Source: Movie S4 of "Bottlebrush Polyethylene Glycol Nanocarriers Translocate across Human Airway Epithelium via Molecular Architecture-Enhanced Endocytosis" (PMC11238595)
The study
The authors make a fluorescent, wormlike bottlebrush polyethylene glycol polymer (PEG-BB) as a possible drug carrier for the lung, and test how it interacts with primary human bronchial epithelial cells (HBECs). The cells are grown at an air-liquid interface until they form a differentiated epithelium that includes ciliated and goblet cells.

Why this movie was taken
It is live-cell imaging of HBECs 7 days after exposure to PEG-BB. Single panel: green is the fluorescein label on PEG-BB; grey appears to be a transmitted-light image. The cells look detached from their membrane and clustered; the paper describes such detachment for another experiment but does not say so for this movie. 300 frames; the frame interval is not given, nor whether the frames are a time series or focal steps, though live imaging suggests time. Scale bar 10 µm.

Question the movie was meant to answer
What is the state of the PEG-BB signal in these cells a week after exposure, and where is it?

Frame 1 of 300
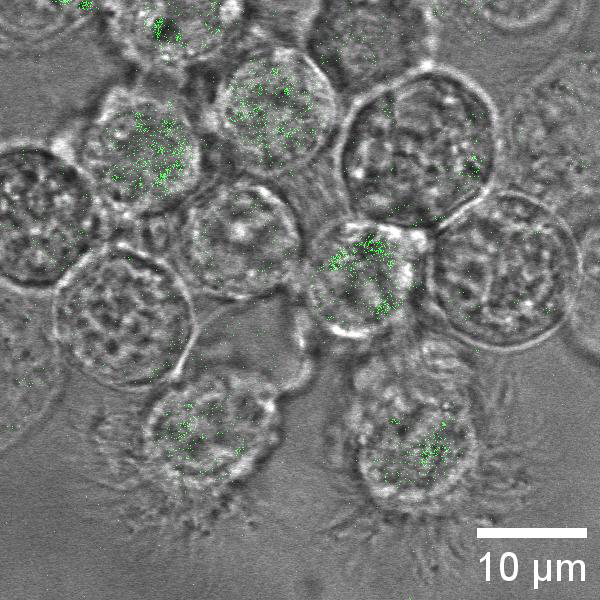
The airway lining works as a mucociliary escalator: goblet cells secrete mucus, ciliated cells sweep it along, and basal cells replenish both. An inhaled carrier must escape that clearance and enter cells to persist. Large PEG polymers generally cross membranes poorly, so entry would probably be by endocytosis, with PEG-BB then held in endosomes or lysosomes, recycled out, or diluted by division. This experiment asks where the polymer sits after a week.

Here the epithelium has lost its sheet form. The cells are rounded, about 10–14 µm across, and clustered, as expected once junctions and attachment to the membrane are lost. Two cells at the cluster's edge still carry fringes of cilia, so they are differentiated ciliated cells; one frame cannot show whether they beat. The smooth, granular cells could be goblet, basal or other types.

PEG-BB remains detectable and uneven between cells. It forms patches within several cell outlines, including both ciliated cell bodies, while neighbours hold almost none and the cilia show little. The patches suggest vesicular storage rather than surface coating, but no organelle marker confirms this. The signal is sparse, and fluorescein dims in acidic compartments, so lysosomal polymer may be underreported; autofluorescence could also contribute.

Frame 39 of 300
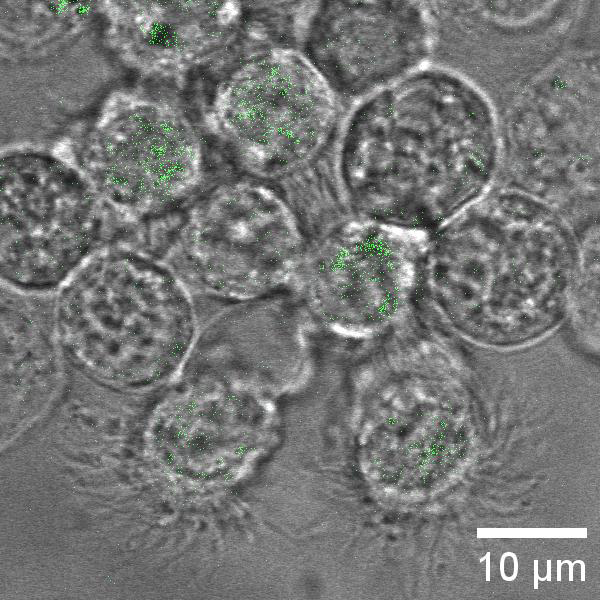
The cilia are moving while the cell bodies hold their places, so at least these detached ciliated cells are probably alive and still making ATP. Around both edge cells the fringes take a different arrangement from frame to frame, splaying out and regrouping, yet cell outlines stay similarly sharp, which favours a time series over focal steps. Axonemal dynein, which bends cilia by sliding microtubule doublets, is the likely motor. Without a frame interval, beat frequency and stroke coordination cannot be read.

Fine parallel strands in the gaps between cells also shift in angle and spacing. They are probably cilia trapped inside the cluster, so the earlier count of two ciliated cells was likely too low.

PEG-BB stays in the same cells and broadly the same patches; its pixel-level flicker is mostly sparse-photon noise. The moving cilia remain nearly unlabelled, so the polymer appears held in the cell bodies, with no visible release or transfer between neighbours.

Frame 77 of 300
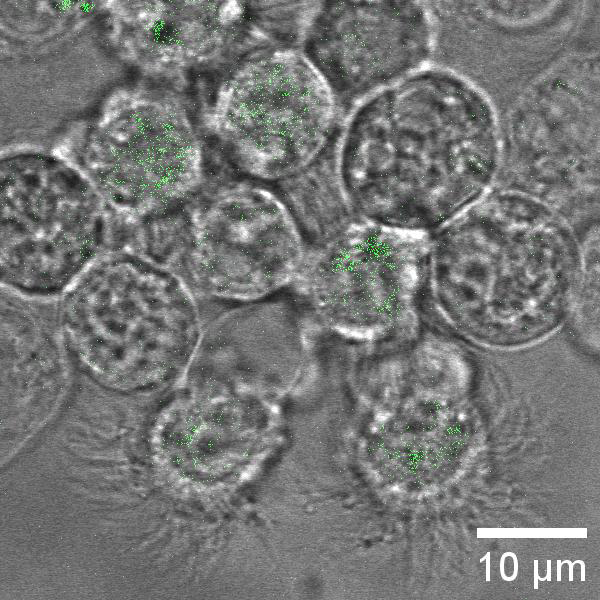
The right-hand ciliated cell is the one that changes: it seems to be slowly turning or deforming while its neighbours shift by less than half a micrometre. The hazy region on its cluster-facing side becomes a rounded, textured lobe, its granules rearrange, and its main PEG-BB patch ends about 2 µm from its earlier place in the body. Because the lobe and the patches change together, the simplest reading is that the cell rolls and brings a different part into focus. In an intact epithelium, anchored cells turn ciliary force into mucus flow; in a detached cell the same force can turn the cell itself. A bleb, or another cell drifting into focus behind it, could also give the lobe, and vesicle transport could move some patches.

In the central cell, which shifts by only about a quarter of a micrometre, the main PEG-BB patches near its upper edge persist through the interval, as expected for polymer held in a stable internal compartment. The cilia still move and remain nearly unlabelled.

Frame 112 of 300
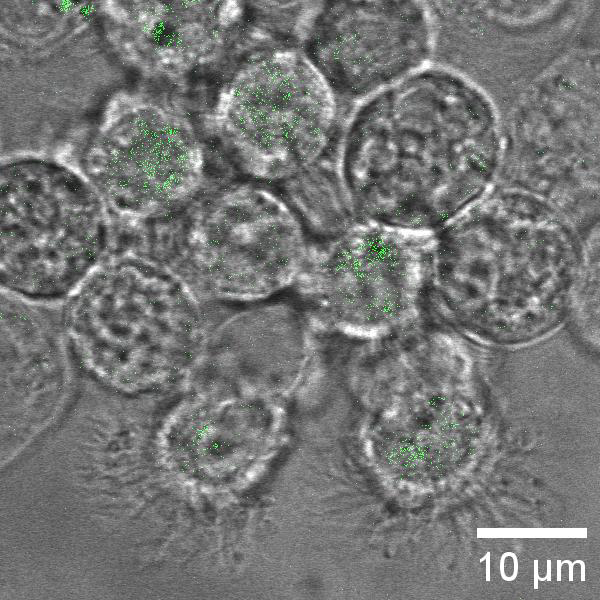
The right-hand ciliated cell is finishing its roll. Its granules and PEG-BB patches still rearrange until about frame 103: the upper patch sharpens on a dark body, a second dark body becomes clear beside it, and the lower signal gathers into one broad patch. By frame 112 the pattern has nearly stopped changing, probably because remaining contacts hold the cell. The outer-flank patch stays in place under photon flicker. The lobe softens and remains nearly free of PEG-BB, so the polymer is confined to one part of this cell, if the lobe belongs to it.

The left-hand ciliated cell's dark, round body also becomes more distinct, so the cluster may be tilting slightly and bringing new depths into focus. From about frame 100 the cells begin to move together, with the left ciliated cell and the smooth, pale body against it shifting about half a micrometre. The pale body lacks granules and PEG-BB. It may be a membrane bleb, which usually excludes organelles; if so, its emptiness fits polymer held in vesicles, though a separate swollen cell could look the same.

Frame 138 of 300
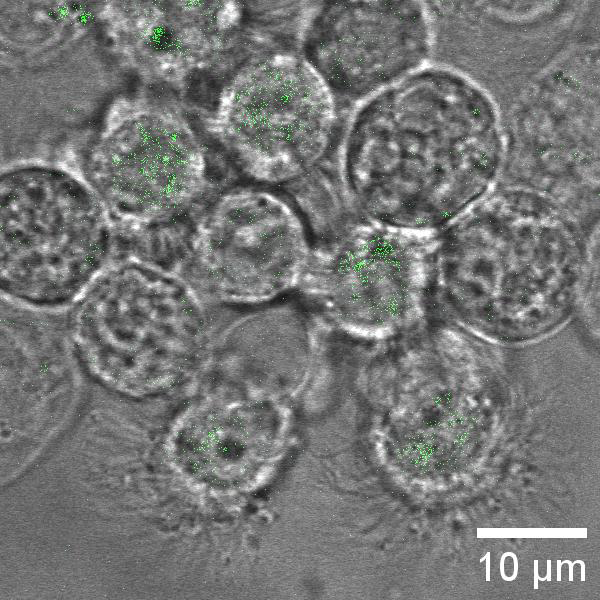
The whole cluster is now turning as one body. The two edge ciliated cells move 0.7–0.8 µm, the granular cells on the left about half a micrometre, and the large round cell only 0.2 µm, because it lies near the pivot; together the steps fit a rigid turn of about 1°. Even the out-of-focus neighbours take part, so one loose edge is not simply giving way. Cilia could supply the torque: healthy nasal cell spheroids can spin by ciliary beating (PMC5364668). Fluid flow or settling could do the same.

In the right-hand ciliated cell, the main PEG-BB patches travel with the body and keep their spacing. This fits polymer held inside the cell and shows that its internal roll has ended. Several patches lie on or beside dark bodies, most clearly in the uppermost cell and at the central cell's upper edge. These could be lysosome-like stores, but some dark bodies have little signal.

The lobe loses its distinct rim and shows fine, shifting strands. It may therefore be partly a ciliary tuft, which would explain its lack of PEG-BB.

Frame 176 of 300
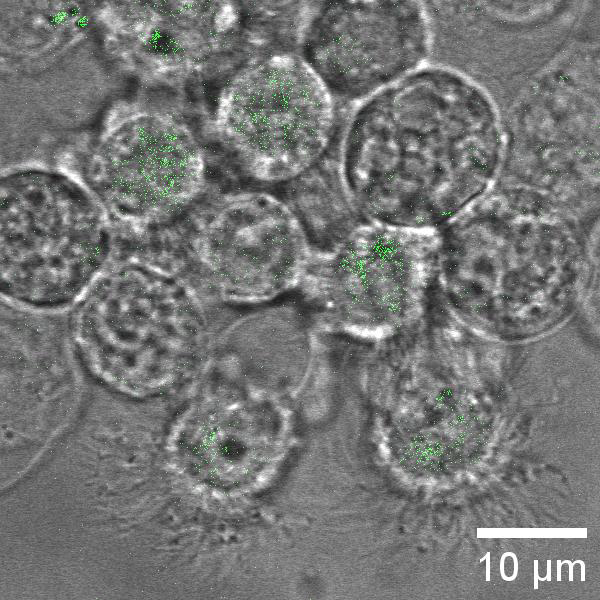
The cluster keeps turning, at a little over half its previous rate. It rotates by about 0.8°: edge ciliated cells and the leftmost granular cell move 0.4–0.5 µm, and the large round cell near the pivot hardly moves. Cilia keep rearranging, so the slower turn need not mean weaker beating; contacts or flow may have changed.

Between the central and right-hand ciliated cells, the former lobe now shows fine, roughly parallel strands that change between frames. This strengthens the ciliary-tuft reading, whichever cell owns the tuft.

A small, smooth bulge beside the larger pale body has lengthened by about a micrometre, and is now about 2.5 µm wide. It behaves like a membrane bleb filling with fluid, and it carries no detectable PEG-BB.

PEG-BB forms discrete patches in the central, uppermost and edge ciliated cells. In the two round cells it fills the interior more broadly, but as clumps that persist and travel with the cell beneath the photon flicker. They probably mark many small stores rather than freely dissolved polymer, although autofluorescent organelles could look similar. The left ciliated cell's dark body has signal beside it and at its rim. The central cell has dimmed by about a fifth since the start, more likely by bleaching or refocusing than release, as the fluid stays dark.

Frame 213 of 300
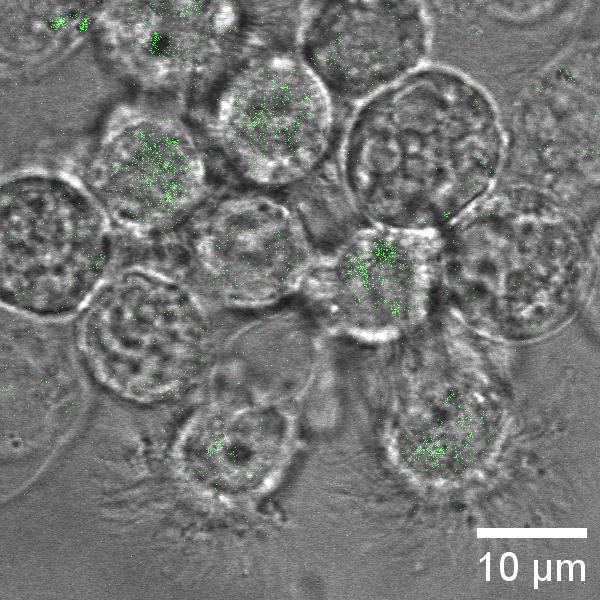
The cluster continues its slow turn, by about another 0.9°. The left ciliated cell, the two granular cells and the right-hand ciliated cell each move 0.4–0.7 µm, the round and uppermost cells about 0.2–0.4 µm, the central cell 0.3 µm and the large round cell 0.1 µm. These differences follow distance from the pivot, so they do not show that some cells are better anchored. Cilia still rearrange at the edge and in the gap above the lower granular cell; they or fluid flow could supply the push.

The lower granular cell keeps its internal pattern as it moves, which suggests tightly packed or crowded contents; stored mucin is one possibility, but nothing here identifies it.

PEG-BB travels with its cells: the left ciliated cell's main patch keeps its place beside the dark body. The leftmost granular cell's small patch, at the edge facing a gap with moving cilia, has become brighter and more compact since the early frames while most cells dimmed. It may be a store coming into focus as the cluster tilts, or vesicles gathering; no source in a neighbour is visible, so this is not evidence of transfer. The fluid stays at background, so I see no release.

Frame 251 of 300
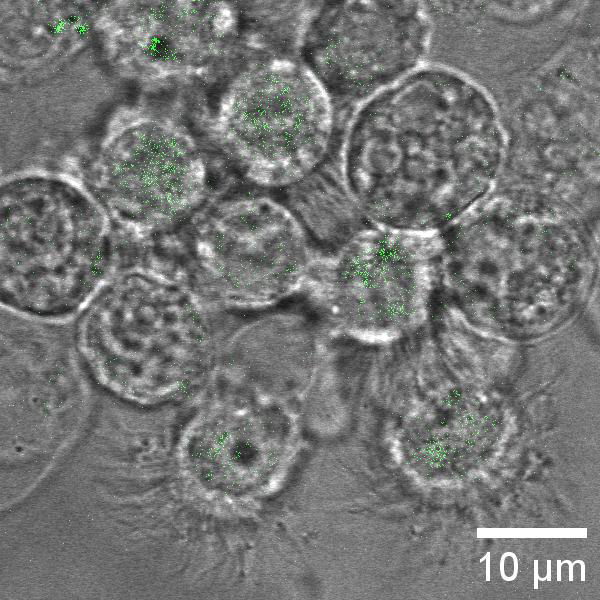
The central cell now looks like a ciliated cell itself, with its cilia beating into the space it shares with the right-hand ciliated cell. Fine strands fan out from its thick lower border, change angle and spacing from frame to frame, and reach toward the neighbouring body. The border could be its apical surface, where basal bodies anchor cilia. The former "lobe" of the right-hand cell is therefore probably this tuft, at least in part. Trapped between two cells, such cilia could push or rock them, but they cannot move mucus along a surface.

The cluster's turn slows to about 0.5°, with edge cells moving 0.3–0.4 µm. Meanwhile the small bulge beside the left ciliated cell swells from about 3 to 4 µm across and rounds up. This steady growth without retraction suggests a bleb on a stressed cell, still without PEG-BB.

PEG-BB stays in the central cell's body, mainly opposite this tuft, and the strands carry no measurable signal. Mouse airway ciliated cells have strong flavin autofluorescence near their luminal surface (PMC10154029), so a store on the opposite side argues somewhat against that source. The right-hand cell also keeps its patches: beating cilia and retained signal coexist in the same cells.

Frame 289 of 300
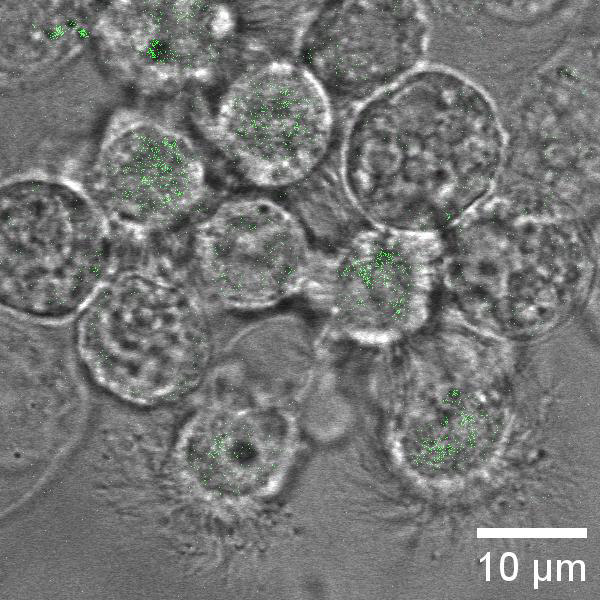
The cluster's turn is dying away, to about 0.3°. The uppermost cell, its outer neighbour and the leftmost granular cell shift only 0.15–0.25 µm toward the cilia-bearing edge, and the other cells move as little or less. Their PEG-BB patches move with them, as expected for polymer inside or firmly on the cells. Cilia keep rearranging as the turn slows, so ciliary motion does not by itself guarantee displacement.

The smooth bulge beside the left ciliated cell enlarges further, to nearly 5 µm. If it is a bleb, fluid is still entering it and it is not being pulled back.

The two round cells keep their PEG-BB in the middle, in clumps that hold their arrangement, with little at the rim. That zone could overlap the nucleus, but nuclear entry would be surprising for so large a polymer; vesicles above or below it are more likely, and autofluorescence remains possible.

In the right-hand ciliated cell the upper and lower patches keep the same pattern. I see no release: a week after exposure, the detected signal remains cell-associated, unevenly distributed and compatible with active cilia.

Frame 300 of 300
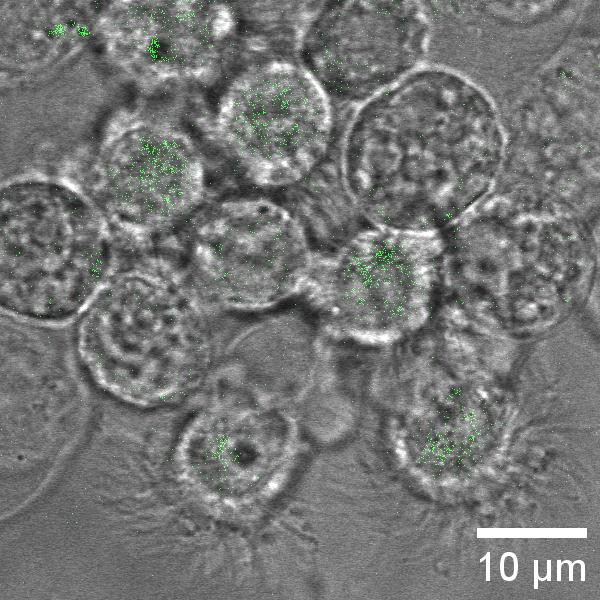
The cluster holds its shape while its cilia keep working. Cell bodies move by about 0.1 µm or less, though eleven frames are too few to say that the slow turn has stopped. Both edge fringes and the tuft between the central and right-hand cells keep splaying and regrouping. The trapped strands beside the large round cell keep changing angle, as expected for beating rather than drift, although coordination remains unknown.

PEG-BB stays patchy in the ciliated cells and broad but clumped in the two round cells, while the pale-centred cell below them shows only sparse, flickering signal. The unlabelled cilia fit vesicular storage: known ciliary structure leaves no room for endosomes or lysosomes, and a gate at the base restricts entry (PMC4794247). Cilia are also so thin that a weak label could go undetected.

By the end, PEG-BB signal has persisted unevenly in or firmly on cells, including ones with active cilia, but the field is about a sixth dimmer than at the start. The dark fluid makes bleaching or a change of focus likelier than release. Slow loss over the week, autofluorescence and the exact compartment remain unresolved.

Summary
In an intact airway, ciliated cells turn dynein-driven bending into mucus flow while secretory cells supply the mucus. Here the cells are rounded and clustered, so cilia beat into open fluid or are trapped between neighbours. Time is known only as frame number. Cilia rearrange throughout, so several cells are probably alive and making ATP. The cluster turns as one nearly rigid body, by about 5° in all, around a point near the large round cell. The turn is slow at first, fastest around frames 100–140 and fading after frame 215. Edge ciliated cells and the leftmost granular cell therefore end about 3 µm from where they began, while the large round cell moves about 0.6 µm. Ciliary torque is a plausible cause, since airway spheroids can spin this way (PMC5364668), but fluid flow or settling is not excluded. Around frames 40–110 the right-hand ciliated cell also rolled or deformed, then kept its internal pattern. Its "lobe" later looked more like a tuft of cilia, probably the central cell's. PEG-BB travelled with its cells, with no visible release.

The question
The movie answers this partly. A week after exposure, the signal attributed to PEG-BB remains detectable, sparse and uneven between cells. It lies within cell outlines, as patches in the central, uppermost and edge ciliated cells and as a broader set of stable clumps in two round cells, while cilia are effectively unlabelled. Patches and clumps moving with their cells support retention in or firmly on them. They suggest vesicular storage, but the study's other movie of an intact layer shows nearly even fluorescence across cells near the apical surface, so cytosolic polymer stays possible without an organelle marker or optical sections. Total signal falls by about a sixth during the movie: the central cell, one round cell and the left ciliated cell lose over a third, the right-hand ciliated cell none. The fluid stays dark, so bleaching and refocusing are likelier than release. Without untreated cells or earlier days in matched images, autofluorescence cannot be excluded nor weekly loss measured. Acid-dimmed fluorescein may hide some polymer.

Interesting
1. The recognisable ciliated cells carry clear PEG-BB patches, while several coarse-granular cells hold little. Uptake or retention may depend on cell type, but so does flavin autofluorescence (PMC10154029). One small patch at the leftmost granular cell's edge brightens about threefold through the movie, perhaps by coming into focus. My confidence is low to moderate because few cells lie in one focal plane. Day-7 counts with acetylated tubulin, MUC5AC and KRT5 staining, including untreated cells, would test it.

2. The left ciliated cell's dark, round body is faint at the start and distinct by about frame 130, with PEG-BB beside it and at its rim rather than filling it. It could be a vacuole, lipid droplet or swollen lysosome. It sharpens while the cluster begins to turn, so tilt into focus is likely. LAMP1 and lipid dyes, a pH-insensitive label and z-stacks would help.

3. A small, smooth body beside the left ciliated cell grows through the whole movie, from a thin bulge to a rounded body nearly 5 µm across, without retracting and without PEG-BB. It is probably a membrane bleb, reflecting detachment stress or early injury despite active cilia. I am fairly confident of the growth, though focus may add to it, but not of the cause. Membrane dye, annexin V, a viability dye and detached, unexposed controls would separate polymer effects from detachment.

